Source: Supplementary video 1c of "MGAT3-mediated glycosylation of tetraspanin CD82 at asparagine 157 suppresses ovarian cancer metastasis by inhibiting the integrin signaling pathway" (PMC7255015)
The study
The authors make human ovarian cancer cell lines that stably express Flag-tagged CD82, or CD82 mutants in which N-glycosylated asparagines are replaced by glutamine, and test cell movement, adhesion and signalling.

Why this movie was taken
It belongs to a set of three (1a-c) comparing ES2 cells with empty control vector (MCS), wild-type CD82, or the N157Q mutant, which cannot be glycosylated at Asn157. The file has no label; from the order it is most likely N157Q, but this is not certain. Single panel, bright-field live imaging at 37 °C, with no fluorescent marker. The small coloured dots on six cells in the first frame are probably manual tracking marks (ImageJ MTrackJ), one colour per cell; they are absent in the last frame. The methods give one image every 5 min over 4.5 h, but the file has 84 frames, so the exact timing is unsure. No clock or scale bar.

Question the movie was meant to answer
How, how far and how fast do individual cells of this line move over the recording?

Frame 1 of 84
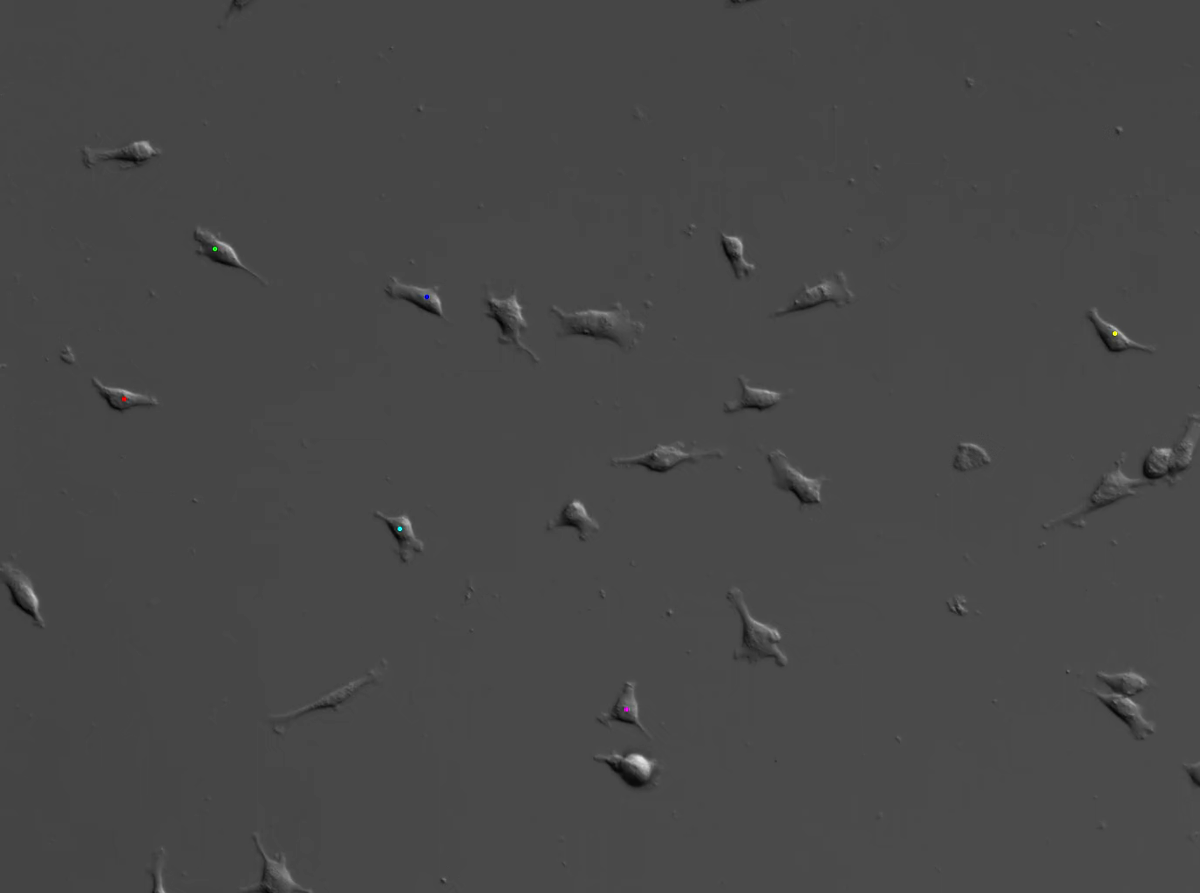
These are ES2 ovarian cancer cells, spread thinly enough on the dish that most must move as individuals. In crawling cells of this kind, actin polymerisation pushes out a protrusion at the front, integrins grip the substrate beneath it, and myosin II contraction pulls the body forward and the tail free. CD82 sits in the plasma membrane, where tetraspanins group with integrins and other receptors; in prostate cancer cells it restrains motility by weakening both front protrusion and tail retraction (PMC3522597). The cells here probably express the N157Q mutant, so the movie would test whether losing the glycan at Asn157 alters that restraint, though only comparison with the vector and wild-type movies can show it.

The cells have already attached and polarised: many are spindle-shaped or triangular, and several have a broad, lobed end opposite a thin process, probably a front and a trailing tail. Others extend two or more processes, suggesting that no single front has won yet. Two cells are rounded: a bright one low in the field that still keeps a process, and one inside a cluster at the right edge. Either could be entering mitosis, poorly attached or dying. A few cells touch neighbours, but the six marked for tracking look isolated, so their paths should mostly reflect their own motility. Shape suggests direction; speed and persistence are still unknown.

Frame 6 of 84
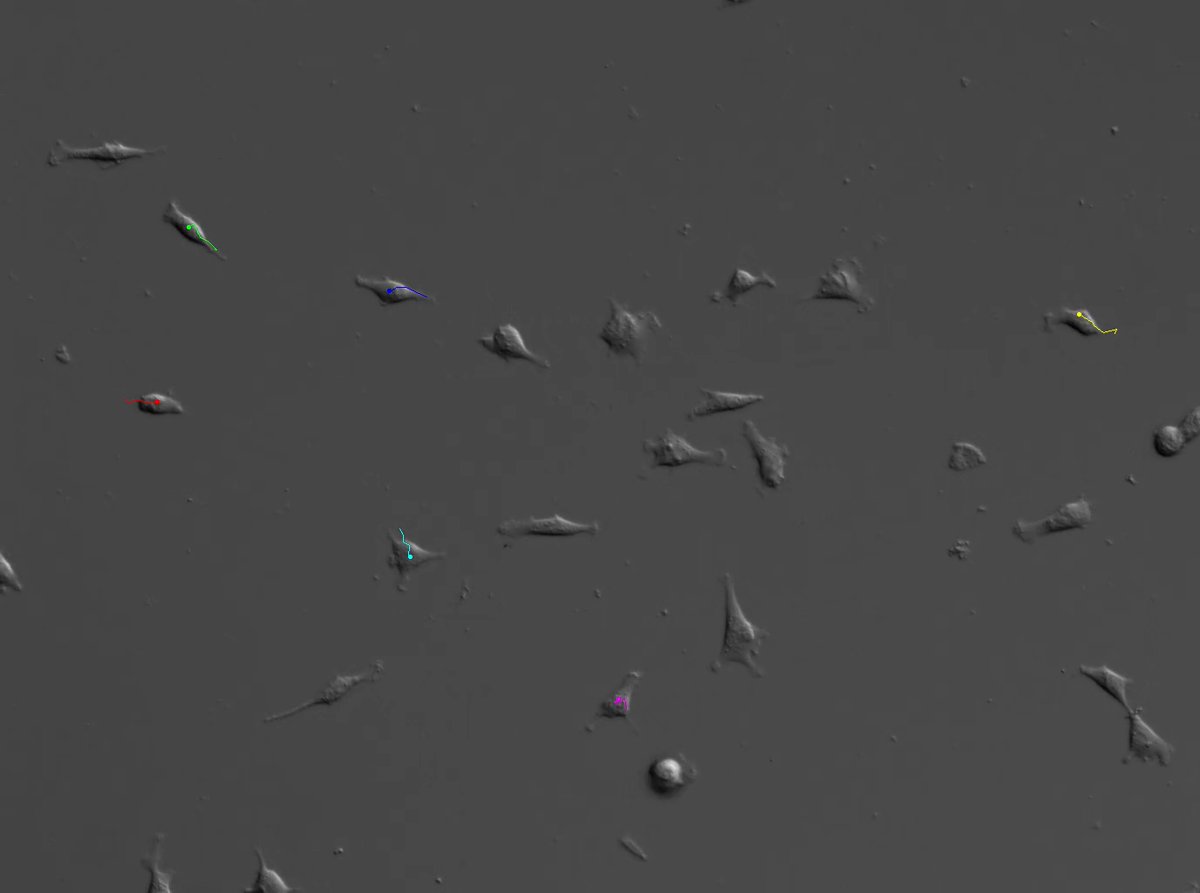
The cells are crawling independently, with no shared direction, as expected if each sets its own front-rear axis without an imposed gradient. Five of the six tracked cells have advanced roughly half a body length in five intervals. Two on the left moved lobed end first, with the narrow end behind, supporting the earlier front-tail reading. The cell below them had two processes; it withdrew one and moved the opposite way, probably because myosin II contraction released that side's adhesions. The sixth cell keeps changing shape but only jitters in place: it protrudes without persistent polarity.

Untracked cells also remodel quickly, one compact cell stretching into a spindle. At the far right, a cell has pulled free of its clustered neighbours, while a nearby pair moves apart, still joined by a thin strand, perhaps a retraction fibre or an intercellular bridge. The bright cell has lost its process and become rounder, which fits mitotic entry but also detachment.

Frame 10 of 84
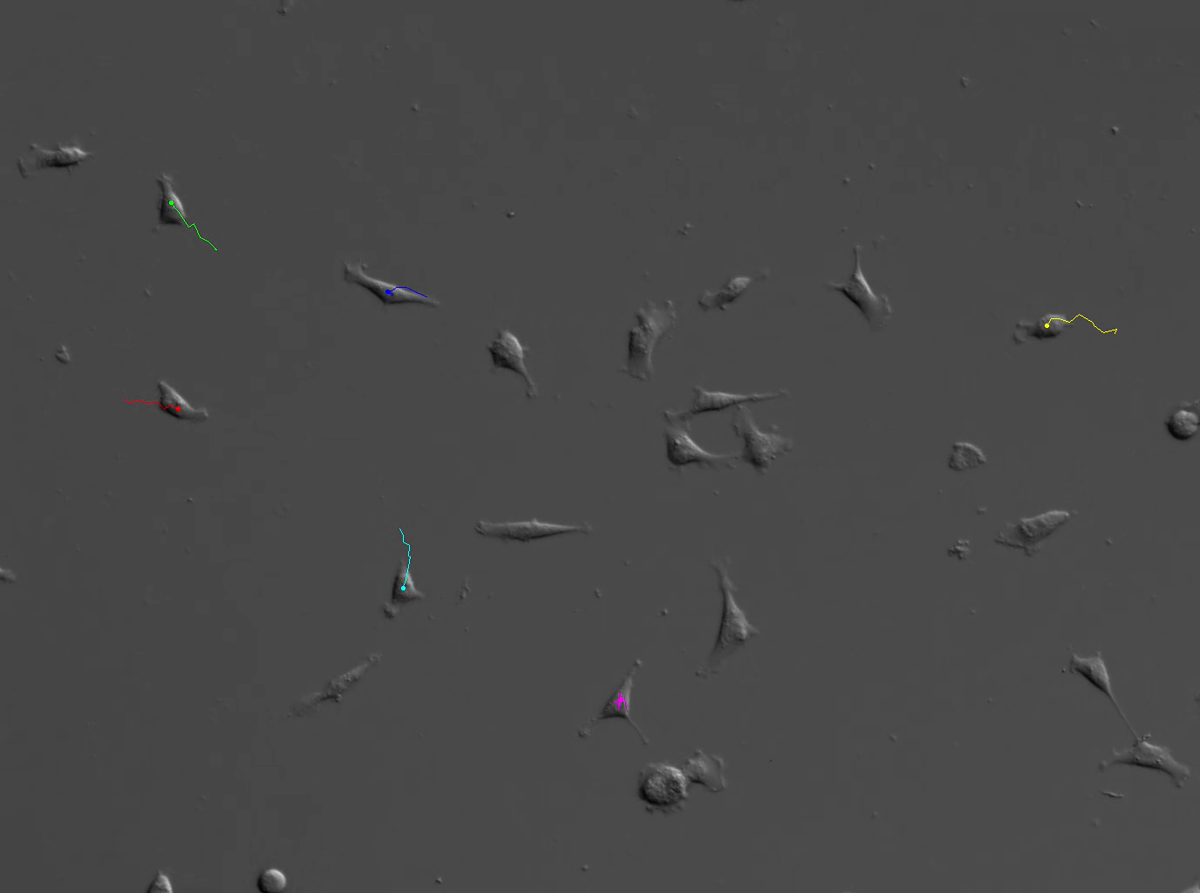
The cells crawl in steps, because front extension and tail release are not tightly coupled. The upper-left untracked cell stays stretched for two frames, then abruptly shortens to about half its length as its body jumps forward, which suggests its rear adhesions gave way under myosin II tension. The tracked cell to its right is caught in the opposite phase: its front lengthens while its tail holds, so its body barely advances. The other directional tracked cells keep moving, and the lower-left one first withdraws its side process. The sixth is still pulled between three processes, so it gains no ground.

The bright cell has flattened and a lobed sheet lies beside it, its own or a second cell's. This weakens the earlier idea of mitotic entry, although late division remains possible. At the lower edge, another cell rounds up within one frame, through mitosis or detachment. The separating pair stretches its strand much longer, while three central cells touch through their processes.

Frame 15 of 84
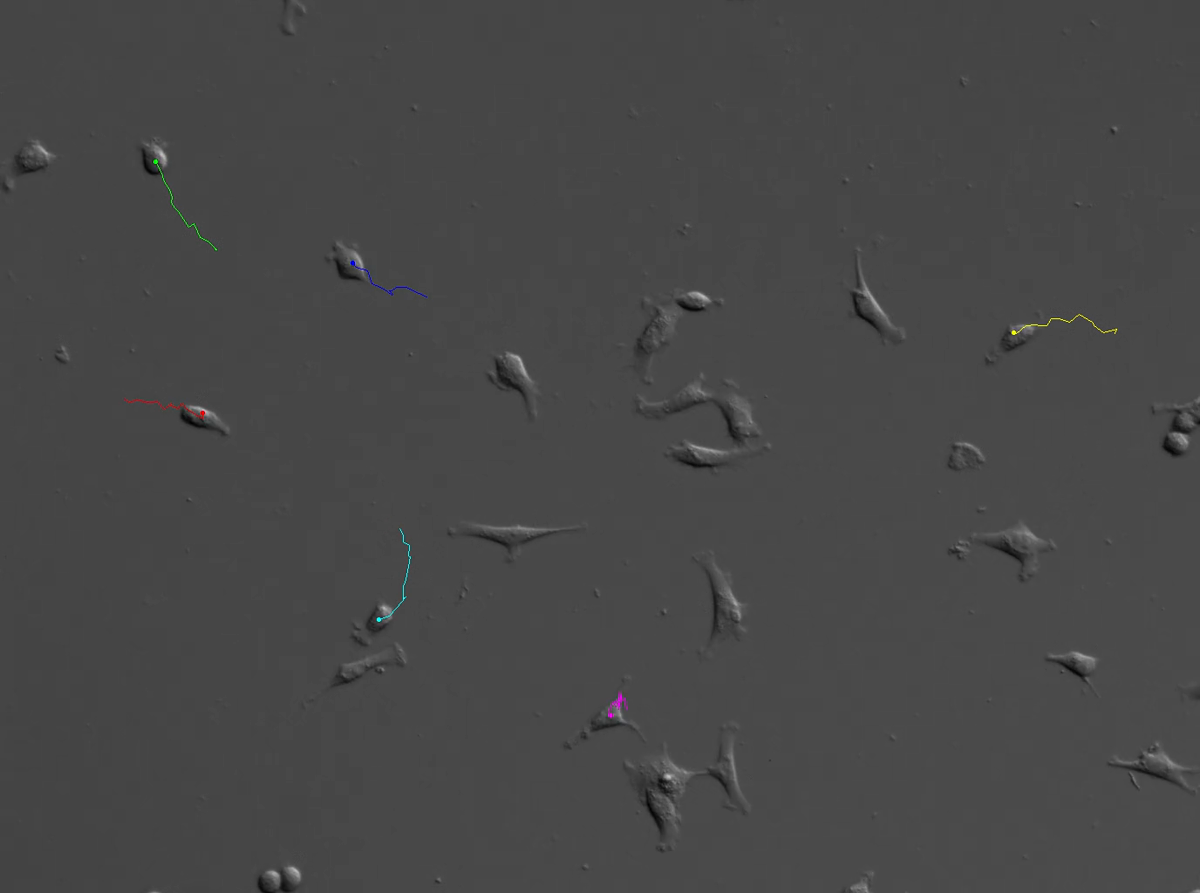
The rounded cell at the lower edge was in mitosis: it cleaves into two equal round daughters by frame 13, which settles the earlier choice against detachment. A rounded cell at the right edge also becomes a round pair, probably by division too, so these cells keep proliferating while they migrate.

The stretched tracked cell completes its step. Its tail comes free and its body shortens and jumps forward, as expected if myosin II tension finally broke the rear adhesions. Three other directional cells keep their headings, but the lower-left one turns toward a neighbour, so persistence is not absolute. The sixth withdraws its upper process and shifts slightly away from it, perhaps a first bias in its polarity. An untracked spindle cell, pulled between opposite ends, sprouts a third process and stays put.

The separating pair loses its strand and the upper cell recoils into a compact shape, fitting release of a taut tail or bridge. The former bright cell re-spreads, still linked to its neighbour; whether they are sisters remains unclear.

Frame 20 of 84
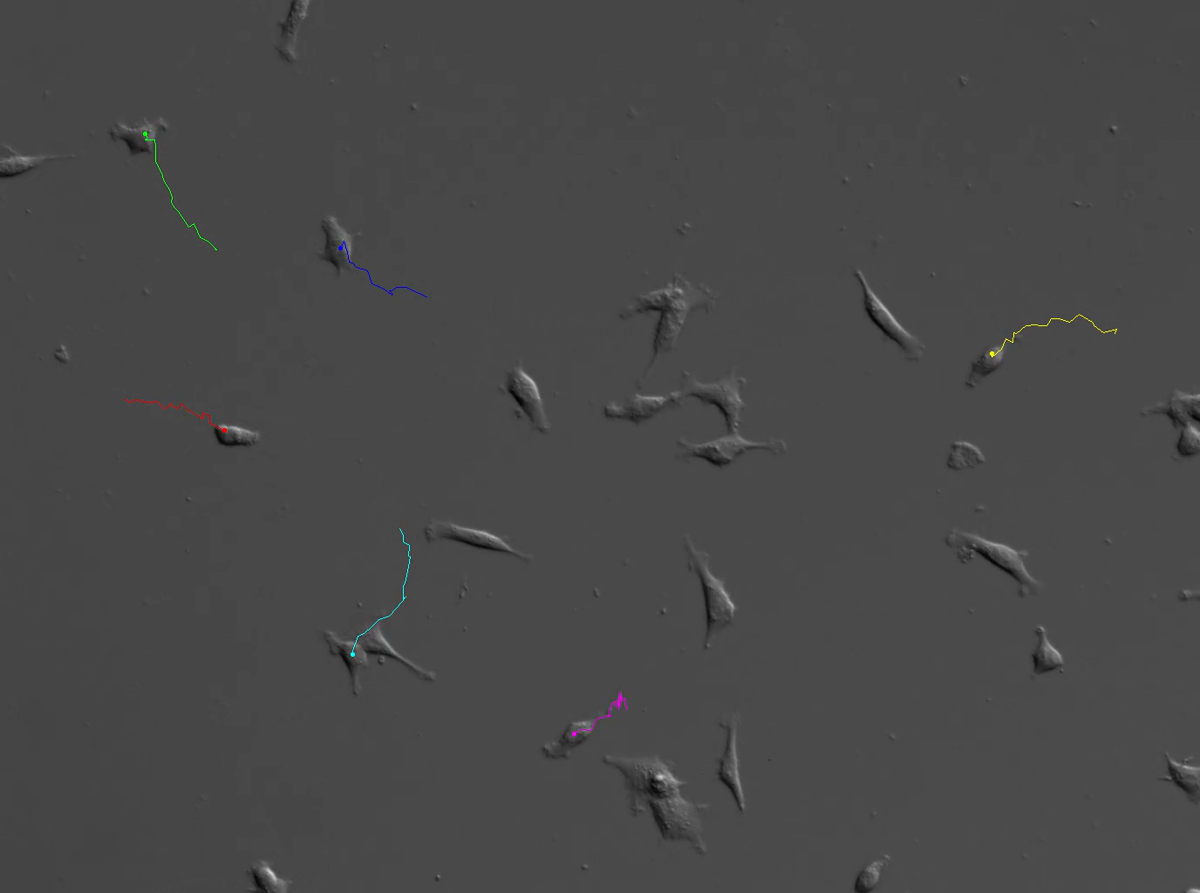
Several cells settle a contest between competing protrusions, and that is what lets them move. The sixth tracked cell withdraws its lower-right process by the next frame, becomes a spindle and then travels steadily toward its remaining lower-left end, confirming the earlier hint of bias. The stalled spindle cell frees its right end around frame 18 and shortens leftward, probably by myosin II-driven release of its adhesions. A multipolar cell on the right also narrows to one axis.

The reverse happens too: the upper-left tracked cell spreads several processes at its front, while its neighbour elongates upward and turns, gaining little ground. The lower-left tracked cell reaches its neighbour and overlaps it without stopping, the pair becoming a branched tangle.

At the lower edge, the two sisters leave mitosis out of step. One flattens into a lobed sheet by frame 17, about four frames after cleavage, as its adhesions presumably re-form, while the other stays round until it lengthens and puts out lobes in frame 20. Elsewhere contacts loosen: one bridge below centre breaks, and the arched central pair narrows to a thin neck.

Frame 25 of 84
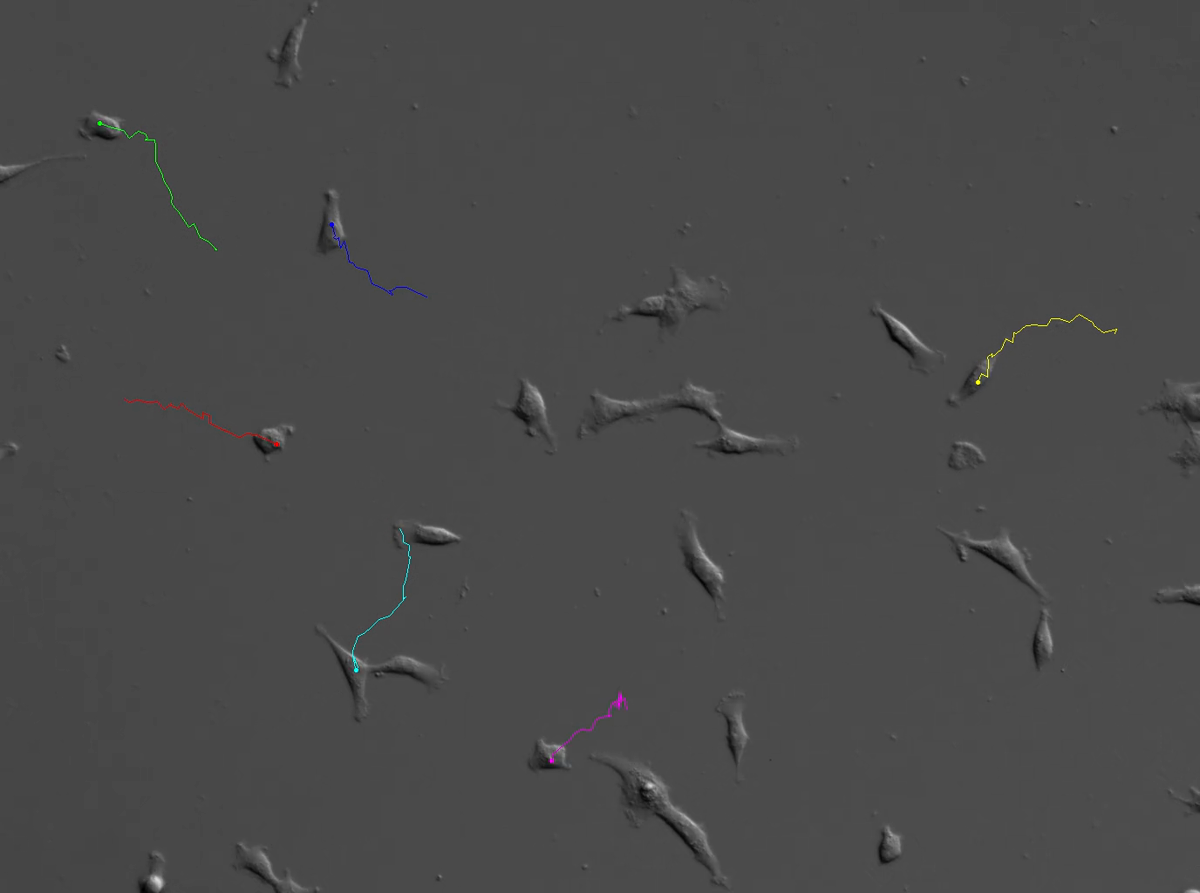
The crawling cells now pull in their tails, and where a clear front exists the release becomes forward movement. The spindle cell above the lower-left pair shortens to little over half its length as its narrow end retracts and its broad end edges forward; two elongated cells right of centre withdraw their lower ends and shift upward. Myosin II tension breaking rear adhesions would explain this.

The upper-left tracked cell resolves its competing processes into one leftward course, so it turns rather than stalls. The left tracked cell keeps its heading but becomes compact and many-cornered, as does the sixth, perhaps a pause before a new front is chosen. The upper-left cell's neighbour gains little ground, its broad end now behind, so its polarity is uncertain.

The lower-left tangle opens: the neighbour swings away to the right, leaving a thin neck, so overlap was not lasting adhesion. The once-bright cell, freed from the spindle beside it, and the lobe below it draw out along one diagonal axis, so one long cell or two overlapping cells are both possible. The central arch re-thickens into a broad band, so the narrowing noted earlier did not lead to separation.

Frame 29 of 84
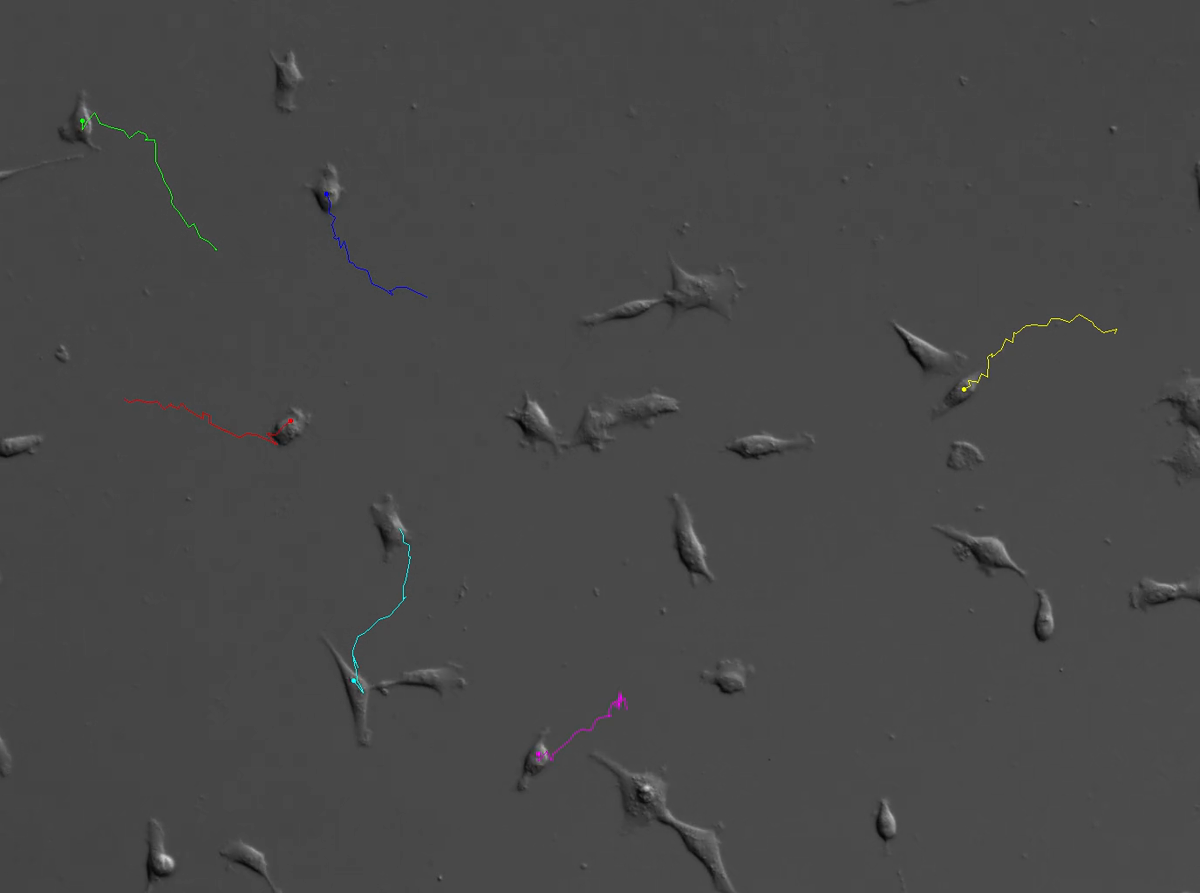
The cells keep coupling tail release to forward steps, and several then choose a new axis. The upper-left cell's neighbour pulls in its broad rear and its body moves up toward the narrow end. This settles its uncertain polarity and shows that a broad end is not always the front. The spindle above the lower-left pair loses its narrow tail by frame 27, then re-extends almost at right angles to its old axis, probably because actin growth restarts in a different part of the edge. A cell near the sixth also compacts as its tail retracts, then spreads on several sides.

Tracked cells differ: the left one turns upward, the right one continues its course, and the sixth lengthens again without advancing. The lower-left one shifts down and partly back, anchored at both ends while its neighbour pulls away.

The central arch's thin link to the cell on its right breaks by frame 28. The arch shortens away from the break, as if tension were released, and its other end touches the cell on its left.

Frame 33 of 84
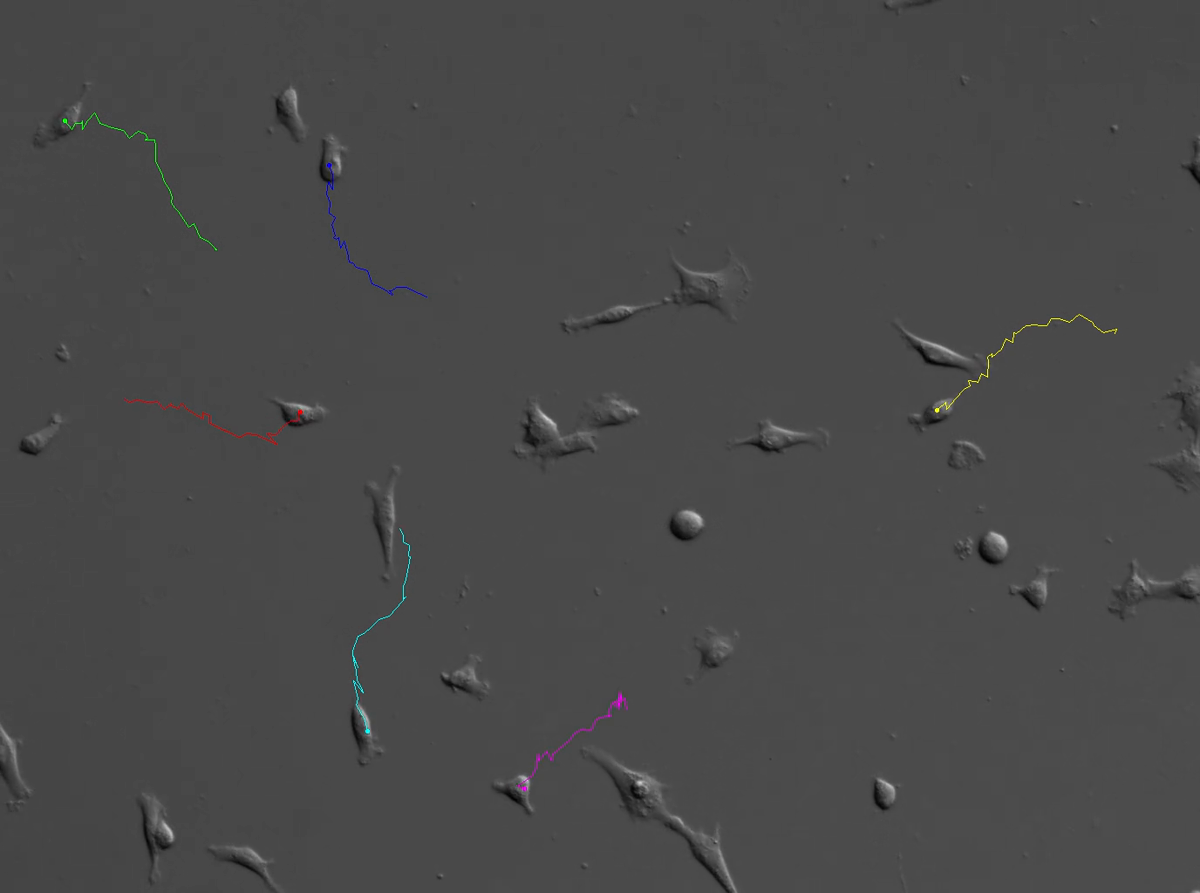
Two untracked spindle cells now stop crawling and pull in their processes to become smooth spheres: one on the right by about frame 31, the other right of centre a frame later. This is probably mitotic entry, in which cells generally dismantle focal adhesions and stiffen their cortex with actomyosin. Neither blebs or drifts away, which makes death or loose detachment less likely, but only cleavage would prove it.

Migration continues around them. The lower-left tracked cell resolves its two-ended anchorage: its link to its neighbour breaks, then its upper tail comes free by frame 32 and the shortened body moves down. The sixth resumes its lower-left course, then spreads side processes. The right tracked cell keeps its heading, the left one re-extends rightward, and the upper-left cell's neighbour stretches upward before its rear follows.

The central arch thins again and resolves into two nearly separate bodies, one pressed against the cell on its left, so the earlier re-thickening was only temporary.

